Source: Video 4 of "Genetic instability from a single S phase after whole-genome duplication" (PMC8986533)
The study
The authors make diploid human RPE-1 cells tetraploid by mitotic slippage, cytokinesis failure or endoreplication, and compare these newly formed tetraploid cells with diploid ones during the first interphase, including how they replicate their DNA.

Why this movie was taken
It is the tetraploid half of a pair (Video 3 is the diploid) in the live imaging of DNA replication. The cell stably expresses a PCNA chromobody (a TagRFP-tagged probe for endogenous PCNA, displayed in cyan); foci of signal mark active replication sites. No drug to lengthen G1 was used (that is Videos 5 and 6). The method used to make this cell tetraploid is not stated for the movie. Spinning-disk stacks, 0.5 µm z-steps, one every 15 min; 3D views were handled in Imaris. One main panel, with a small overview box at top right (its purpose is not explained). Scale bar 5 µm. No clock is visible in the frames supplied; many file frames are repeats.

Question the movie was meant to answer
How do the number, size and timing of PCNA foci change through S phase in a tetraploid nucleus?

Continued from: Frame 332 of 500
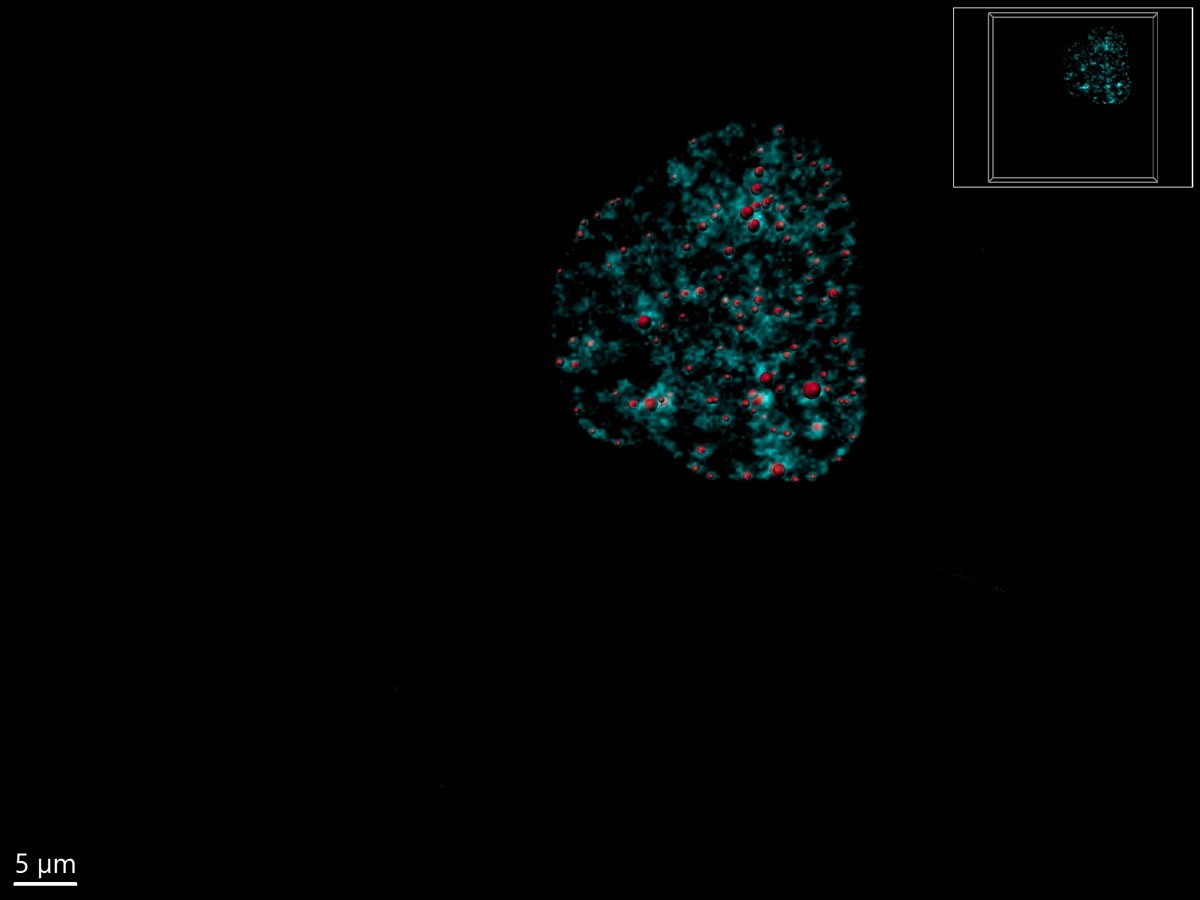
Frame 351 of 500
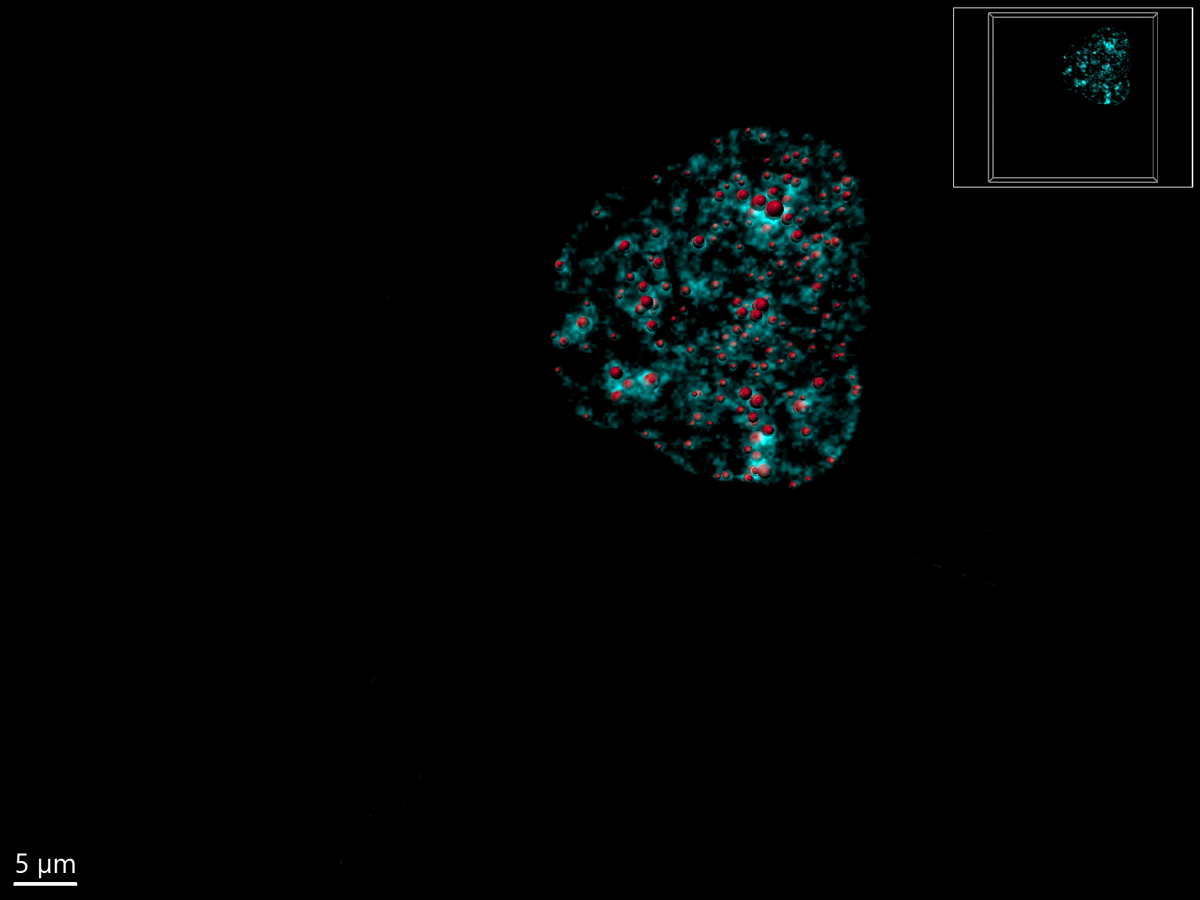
The nucleus is concentrating more of its replication in a few regions, advancing toward the late pattern without having reached it. Over at least 45 minutes, the cluster in the tapered half built into several large PCNA foci within a bright patch. In the broad half, the rim site intensified and extended inward as a column of foci, while the largest focus nearby held for one time point and then gave way to smaller ones. Two patches on the indented side persisted and strengthened.

Neighbouring origins in late domains are probably firing close together in space and time, so clamps accumulate regionally while individual sites finish and unload. Slow unloading or stalled forks could also keep patches bright, and PCNA loading alone cannot exclude this.

Many small foci remain and medium ones have become more numerous, so new sites are probably still outpacing completed ones. The nucleus barely changed in size, making compaction an unlikely cause of the stronger signal.

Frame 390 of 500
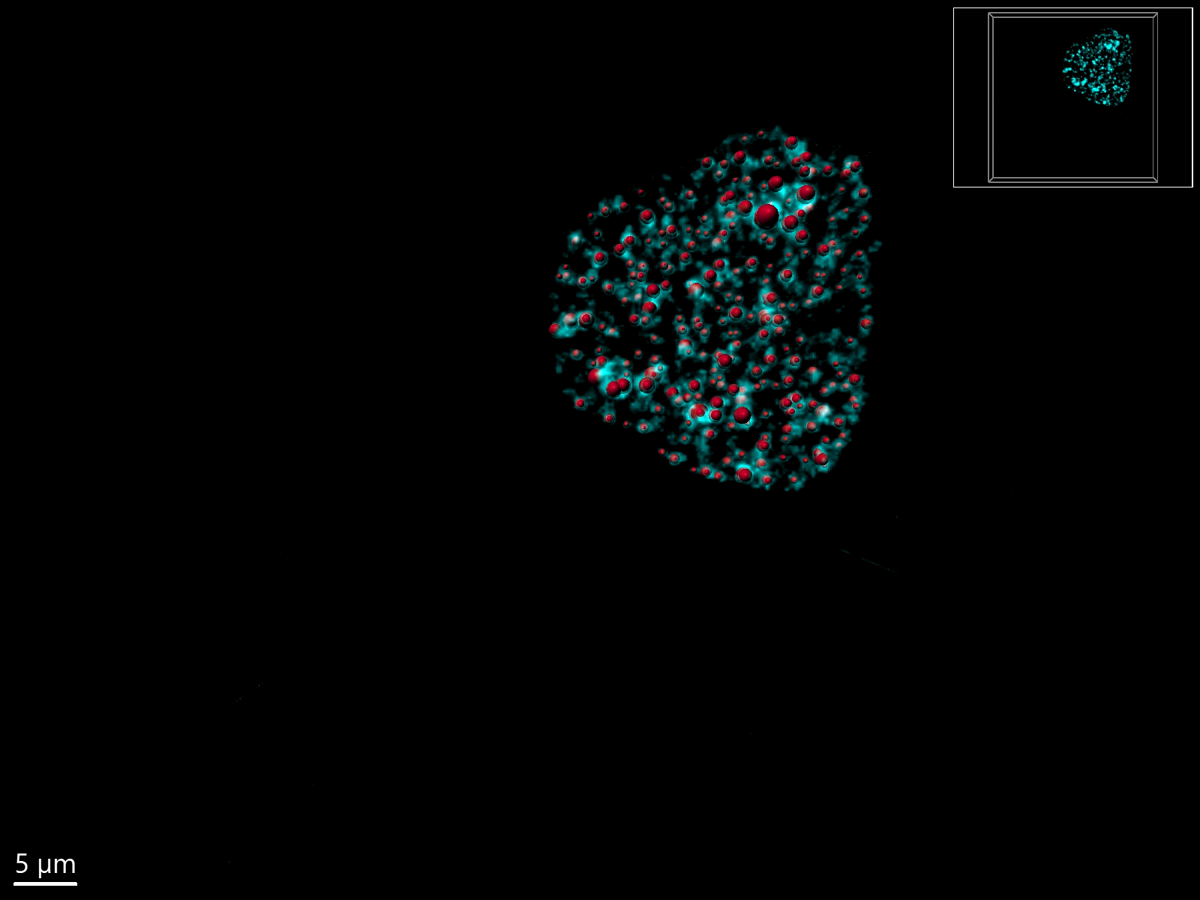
The nucleus is moving further toward a late-S pattern, as the fine PCNA mesh resolves into separate, coarser foci with clearer empty spaces between them. Over an hour and a half, sites flagged by marker spheres rose from about 150 to about 230 and then levelled off over the last 45 minutes, so new discrete sites at first outpaced completed ones and the two are now close to balance. Forks in some small domains have probably finished and released their clamps, while clustered origins in later-replicating chromatin load more.

The strong sites differ in how long they last. In the tapered half, several foci gave way to one dominant focus that held for at least 45 minutes, which fits sustained replication of a large compact domain, although slow or stalled forks would look similar. The column in the broad half broke into separate foci, and one site at the indented edge flared for a single time point before weakening.

Medium foci remain numerous everywhere, so many domains are still replicating together rather than dwindling to the few large sites typical of late S in other mammalian cells. In HeLa cells with the same kind of probe, the number of foci also peaks well into S phase, as replication moves to the nuclear periphery (PMC3447815). Nuclear size is nearly unchanged, so spreading does not explain the separation.

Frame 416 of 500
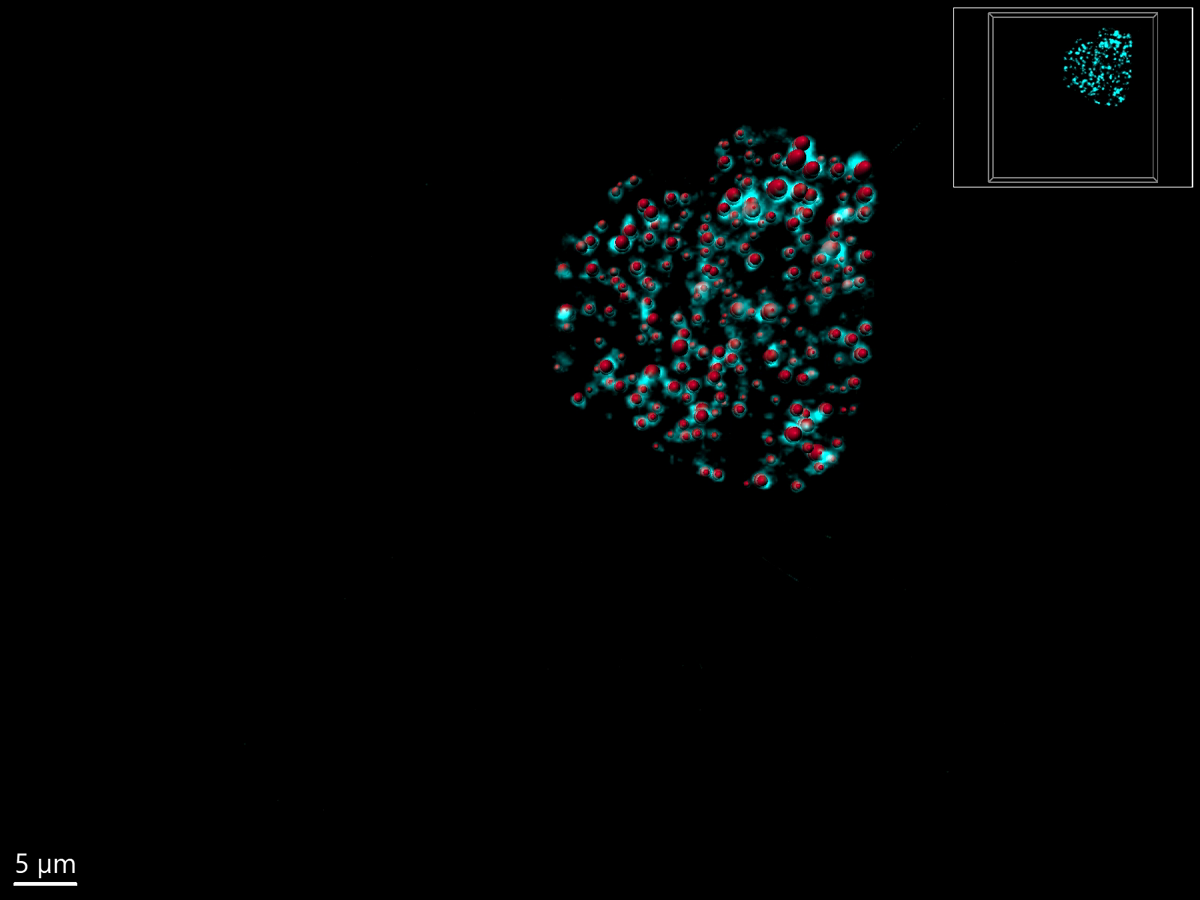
The nucleus now appears to be entering late S phase: small domains are finishing faster than new ones start, so the balance has reversed since the earlier build-up. Over at least an hour, most of the fine PCNA mesh disappeared and small foci became fewer, leaving well-separated medium and large foci with wide gaps, especially in the broad half. Forks there have probably met and released their clamps. Brighter remaining foci could also make the display hide weak ones, but the nucleus kept its size, so spreading is not the cause.

Late domains continue to take turns. The dominant focus in the tapered half persisted through most of the interval, then gave way to several medium foci, while a large site arose at the nearby tip and lasted at least half an hour. Strong sites also appeared along the adjacent edge, probably in late-replicating chromatin at the lamina. Two foci on the indented edge flared together, and only one remains clearly strong. With well over a hundred foci left, completion is not imminent.

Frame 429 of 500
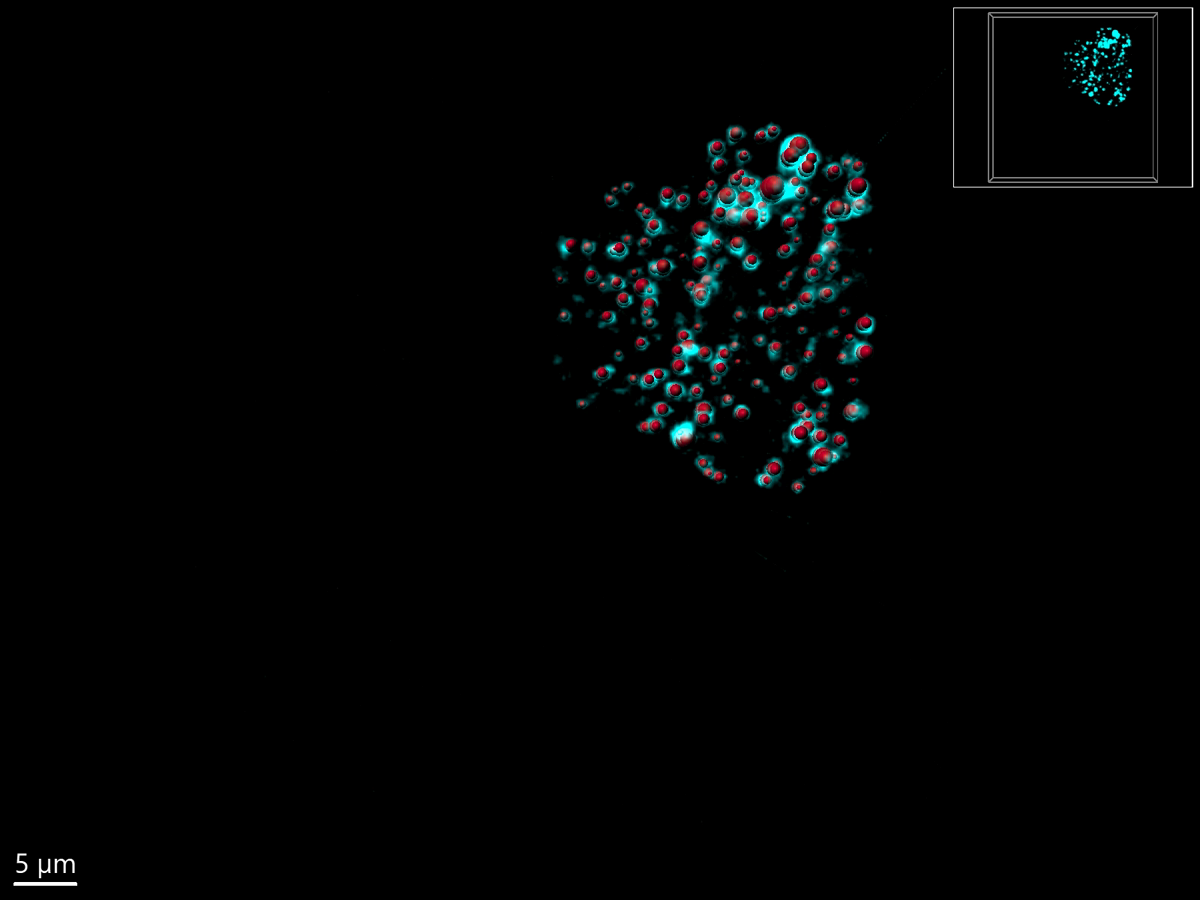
The nucleus is now clearly in late S phase: over at least half an hour, domains finished across most of its volume while replication intensified in a few regions. Small PCNA foci and the remaining haze thinned in both halves, leaving mostly isolated medium foci. This extends the earlier reversal, with clamps being released faster than new sites load them. Display scaling may hide weak foci, but the nucleus kept its size.

In the tapered half, by contrast, the central patch condensed around one larger focus and the tip site merged into an intense cluster. The tip has now stayed strong for about an hour, probably because many late origins fire close together in a compact domain; the inactive X of this female line is one candidate, but nothing marks it here. Stalled forks or slow unloading could also prolong the signal.

Elsewhere, the strong focus on the indented edge had faded by the next time point, while one in the broad half built up over two. Late domains therefore still start and finish out of step. Roughly a hundred or more foci remain, so copying is not complete.

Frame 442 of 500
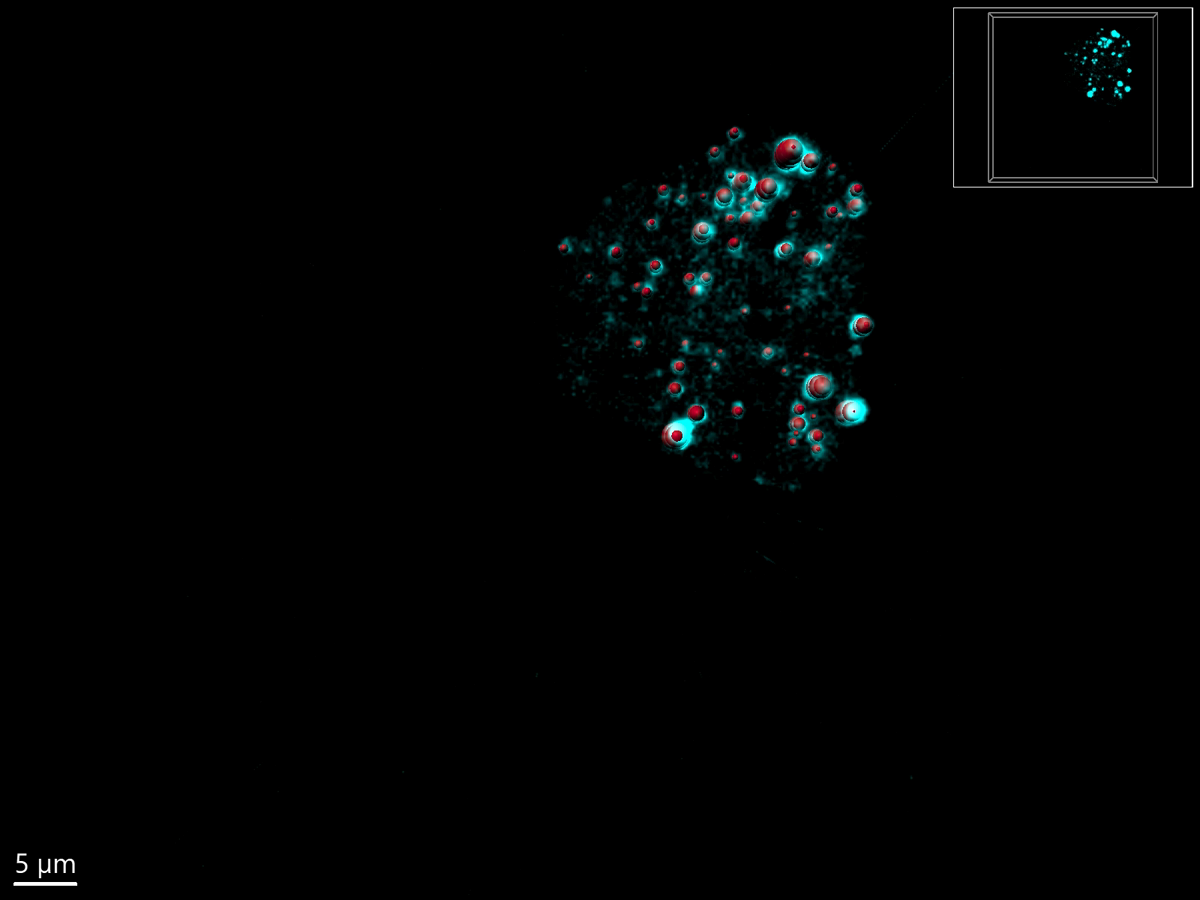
The nucleus is deep in late S phase, with most domains now copied and replication reduced to a few large sites. Over at least half an hour, PCNA foci fell from over a hundred to roughly fifty to sixty, first thinning through the interior and then almost everywhere, as forks probably met and released their clamps. A faint, grainy PCNA signal now fills the nucleus, probably including unloaded clamps. Because such weak signal is visible, earlier concerns that display scaling hides foci no longer explain this loss well. Nuclear size is unchanged.

The surviving sites are those expected of compact, late-replicating chromatin. The tip cluster consolidated into one dominant focus, active for about an hour and a half. The central patch in the tapered half brightened briefly, then broke into medium foci. In the broad half, one strong site persisted while two near the edge strengthened, so late domains still finish out of step. Persistent foci could also contain slow or stalled forks, which PCNA alone cannot reveal.

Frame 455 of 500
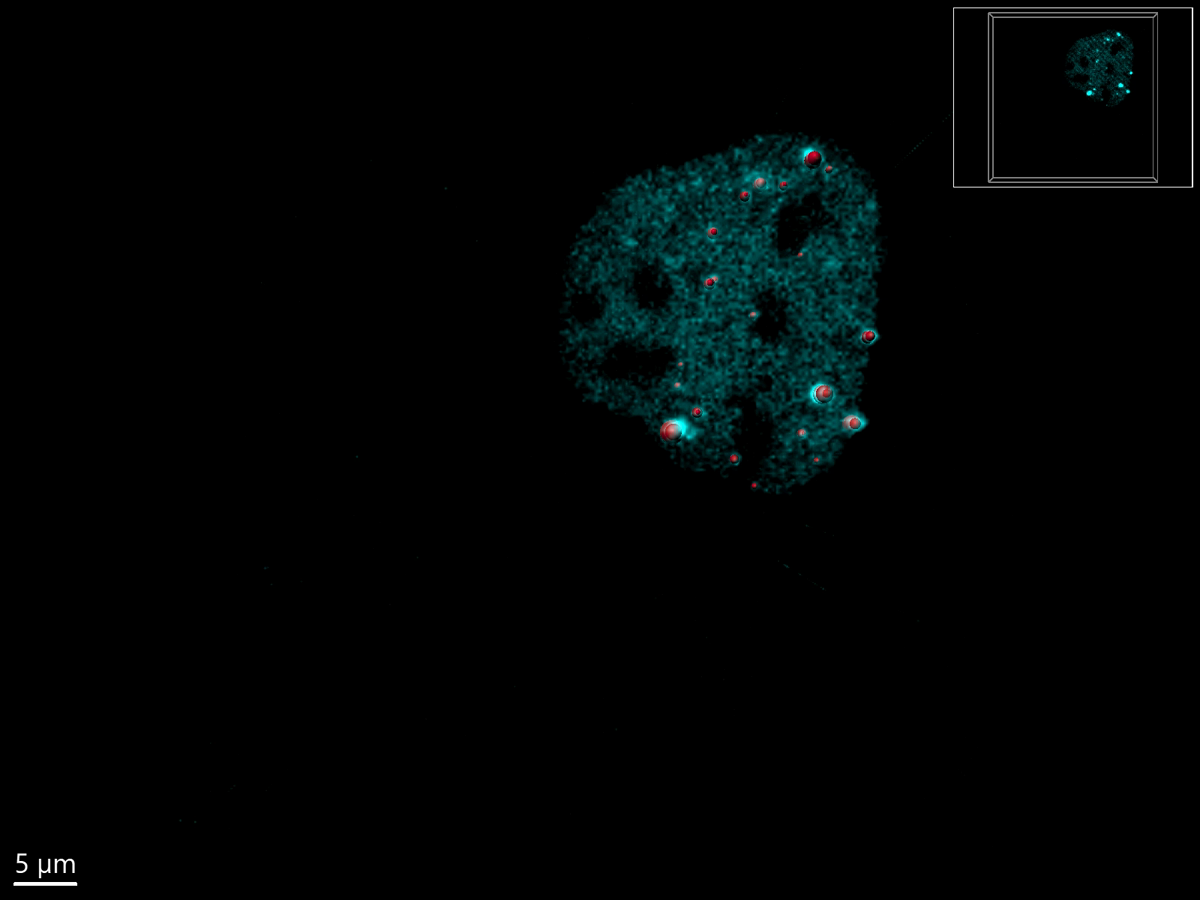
The nucleus is close to finishing S phase, with only a few late domains still replicating. Over half an hour, PCNA foci fell from roughly sixty to about twenty, most of them small. The central patch in the tapered half was lost first. The tip focus shrank after about two hours, which suggests slow completion of a large domain rather than permanent fork arrest. In the broad half, one site remains strongest while the two near the edge weaken but persist. These last sites are probably compact heterochromatin whose forks have yet to meet.

As foci vanished, diffuse PCNA rose severalfold through the nucleoplasm and revealed several sharply excluded areas, strengthening their identification as nucleoli. Clamps released from finished DNA probably feed this pool. Rescaling of the display to dimmer foci is an unlikely cause, because the nucleus stayed dark before S phase, when there were no bright foci at all. The nuclear outline stays nearly constant, with no sign of mitosis.

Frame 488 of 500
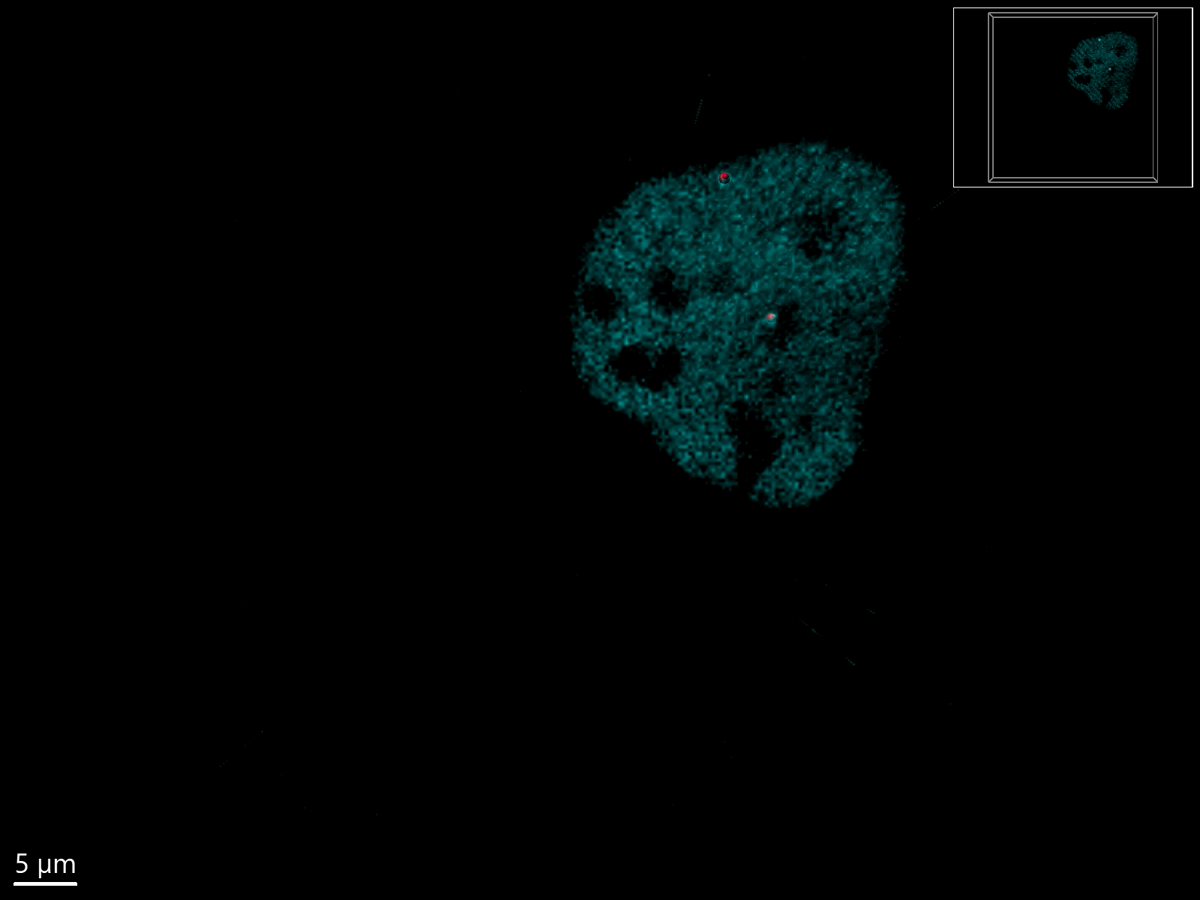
The nucleus has almost finished S phase and is approaching G2. Over an hour and a quarter, PCNA foci fell stepwise from about twenty to two. The large late sites shrank over successive time points rather than switching off together: the tip focus, active for close to three hours in all, and the strongest broad-half site dwindled to small spots before disappearing. Gradual clamp release as their last forks met fits this better than lasting fork arrest.

The two survivors are not the former giants but small foci, one beside a nucleolus and one at the nuclear edge. The nucleolar focus was already present and brightened before weakening. The edge focus was new: it appeared one time point into this interval, while nearly everything else was finishing, and has lasted about an hour. Both may be small late domains still replicating, the edge one from origins that fired very late, though PCNA also loads during DNA repair.

Diffuse PCNA persists and stays out of the nucleoli, as expected of an unloaded pool in an intact nucleus. It levelled off early in the interval, once most foci had gone. Nuclear size is nearly constant, with no sign of mitosis. Disappearing foci show that replication sites are shutting down, not that every sequence was copied.

